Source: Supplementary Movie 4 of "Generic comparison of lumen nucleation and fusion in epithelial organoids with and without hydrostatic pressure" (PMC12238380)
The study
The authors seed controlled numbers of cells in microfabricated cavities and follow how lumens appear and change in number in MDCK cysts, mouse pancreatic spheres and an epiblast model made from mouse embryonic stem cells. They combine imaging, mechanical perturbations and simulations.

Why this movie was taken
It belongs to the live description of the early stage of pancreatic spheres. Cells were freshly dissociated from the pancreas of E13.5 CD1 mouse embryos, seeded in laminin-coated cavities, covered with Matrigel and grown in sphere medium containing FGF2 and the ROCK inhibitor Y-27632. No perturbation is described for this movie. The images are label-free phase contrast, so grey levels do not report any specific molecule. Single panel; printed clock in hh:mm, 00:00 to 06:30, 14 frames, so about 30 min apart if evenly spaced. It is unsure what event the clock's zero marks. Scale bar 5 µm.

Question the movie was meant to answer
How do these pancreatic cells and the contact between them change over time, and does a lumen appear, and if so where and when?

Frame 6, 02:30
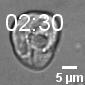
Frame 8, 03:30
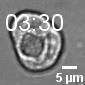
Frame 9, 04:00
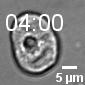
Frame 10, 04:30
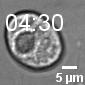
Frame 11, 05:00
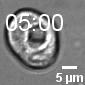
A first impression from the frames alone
Cavity becomes small and round, without wrinkling, then regains its size: a membrane-area problem that suggests pinching into a round part and a flattened slit. Seen: the cavity goes from 7–8 µm (03:30) to a smooth 4–4.5 µm ring with a thicker, darker rim (04:00), then back to 6.5–7 µm (04:30). Only at 04:00 do a ~6 µm oblique line and an elongated pocket appear nearby. Inference: if these are spheres of one structure, the wall area falls from about 180 to about 57 µm² and returns to about 140 µm². A simple leak removes water faster than membrane and should leave a crumpled wall, as at 05:30, not a smaller round one. Either two thirds of the wall is retrieved and re-added at half-hour scale, or the lumen pinches so that the missing wall lies collapsed in the line and pocket, or the section changed. The pinching reading needs no large membrane turnover and explains why line and small ring appear together. Rotation remains a strong rival.

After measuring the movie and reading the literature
New pancreatic cavity briefly looks smaller, then recovers
In one pair of embryonic mouse pancreas cells, the newly formed cavity looks about 60% smaller in area in a single half-hour frame and then mostly regains its size; whether it really emptied, turned, or pinched in two cannot be settled from this single-view, label-free movie.

The tests that would decide the matter, lumen volume in a z-stack and an apical marker on the line, cannot be run on this movie. There is one marked dip, in one frame, of one cell pair.

When two dissociated pancreatic cells meet and compact, a cavity opens between them. Its projected area is about 53 µm² at 03:30, 20 at 04:00 and 41 at 04:30, across thresholds and in a separate edge trace. The rim darkens from grey 89 to 55 and returns to 85. Two details of the first account fail. The small ring is not cleanly closed, since a grey lobe opens from its lower right. The oblique line is not special to 04:00: streaks are visible at 02:30, 03:30 and 05:00.

The microscope probably did not refocus: a neighbouring particle and the outer rim look steady, unlike Movie 6. Rotation is harder to dismiss. The narrowest caliper before and after exceeds the widest at the dip, by as little as 0.6 µm on the return side. That excludes rigid rotation only if the image is a full silhouette. My optical model says so at NA 0.4, but not at NA 0.75 with a wide condenser, where its own control fails. The paper gives no objective for this experiment.

I favour a real, brief reduction with refilling (about 0.45), closely followed by a changed section (about 0.37). Outer size gives mixed evidence: the first step fits fluid loss, the return overshoots, and the crumpled 05:30 frame has a large outline. Whether 05:00–05:30 is a second emptying is not established, because the cavity area is unreliable there. Pinching is possible (about 0.1) but lost its main supports: the line is not unique, and missing membrane could lie in unresolved folds. What is seen is a smaller, darker outline; cause, volume and membrane fate are untested.

The behaviour would be of a known kind. Hepatocyte canaliculi open and close every 20–30 min (PMC4867683), and pancreatic organoid lumens collapse when their barrier is opened, with E13.5 pancreas naturally leaky (PMC12807866). What is new is at most one possible spontaneous case in a two-cell pancreatic lumen. The source paper uses the movie for nucleation only, and Fig. 3d stops at the frame before the dip.

It repeated in 0 of 3 other movies, none of which gives a fair test: Movie 3 ends too early. Z-stacks every 1–2 min with a membrane dye and podocalyxin would separate emptying, rotation and pinching.

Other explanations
1. Rotation or depth change of an unchanged lumen: about 0.37. For: orientation changes between frames and the cavity centre moves. At NA 0.75 with a wide condenser, a 7.5 µm lumen displaced 4.5 µm towards one side reads 2.8–4.8 µm, and even an undisplaced one can read 3.6. But in that setting the control, a true 4.3 µm lumen, reads 1.2–3.2 µm, so the read-out is unreliable there. Against: at NA 0.4 the displaced lumen keeps a 6.6–8.2 µm edge, while the 4.3 µm control reads 3.4–4.4 with one failure at 1.8; the observed ring is sharper and darker, whereas displacement tends to blur it. The model is bright-field with assumed refractive indices; the true NA is not given.
2. Pinching into a round part and a flattened slit: about 0.1. For: line and lobe accompany the small ring. Against: streaks are not unique to 04:00, no link between line and ring is visible, and a cell–cell contact seen edge-on explains the line.
3. Global stage defocus: about 0.05. Movie 6 shows that refocusing changes lumen appearance; particle and rim are steady here, though the blurred particle is not a sensitive gauge.
4. A different cavity or vacuole at 04:00: about 0.03; not excluded.

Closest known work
Nearest opened: PMC4867683 (passages read). Bile canaliculi of HepaRG and human hepatocytes open and close spontaneously every 20–30 min in phase contrast, with ROCK/MLCK/myosin involved; it cites canalicular motility in hepatocyte couplets. Same: a shared lumen shrinks and reopens on this timescale. Different: hepatocytes, repeated events at 1-min sampling; here one dip, in medium with a ROCK inhibitor.
PMC12807866 (passages read): pancreatic organoid lumens collapse when the barrier is opened with cCPE or capsaicin; E11.5–E13.5 pancreas is leaky. Same organ; different: induced, multicellular.
Not opened: PMC8419000 (intestinal inflation–collapse; unavailable); abstracts only: PMC8664257 (Hydra inflation–deflation), PMC8329733 (hepatocyte bulkheads), PMC10656516, PMC8445475 (microlumens and coarsening).
Left as new: at most one possible spontaneous dip in a two-cell embryonic pancreatic lumen. No search hit described pinching and re-merging of such a lumen.

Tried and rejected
Global refocus: neighbouring particle and outer rim unchanged. Line unique to 04:00: rejected by eye; the ridge detector is too unspecific to add much. Optical shrinkage of a displaced lumen: depends on unknown NA and condenser, and its control fails at NA 0.75 with the wide condenser. Outer-volume bookkeeping: inconsistent on the return step and at 05:30, with the top of the outline under the clock. A fixed-threshold ray measurement in a check was broken by bright speckles inside the 03:30 and 04:30 cavities and is discarded. Threshold area at 05:30 is unusable. Checks crashed part-way; only values printed before the crash are used.

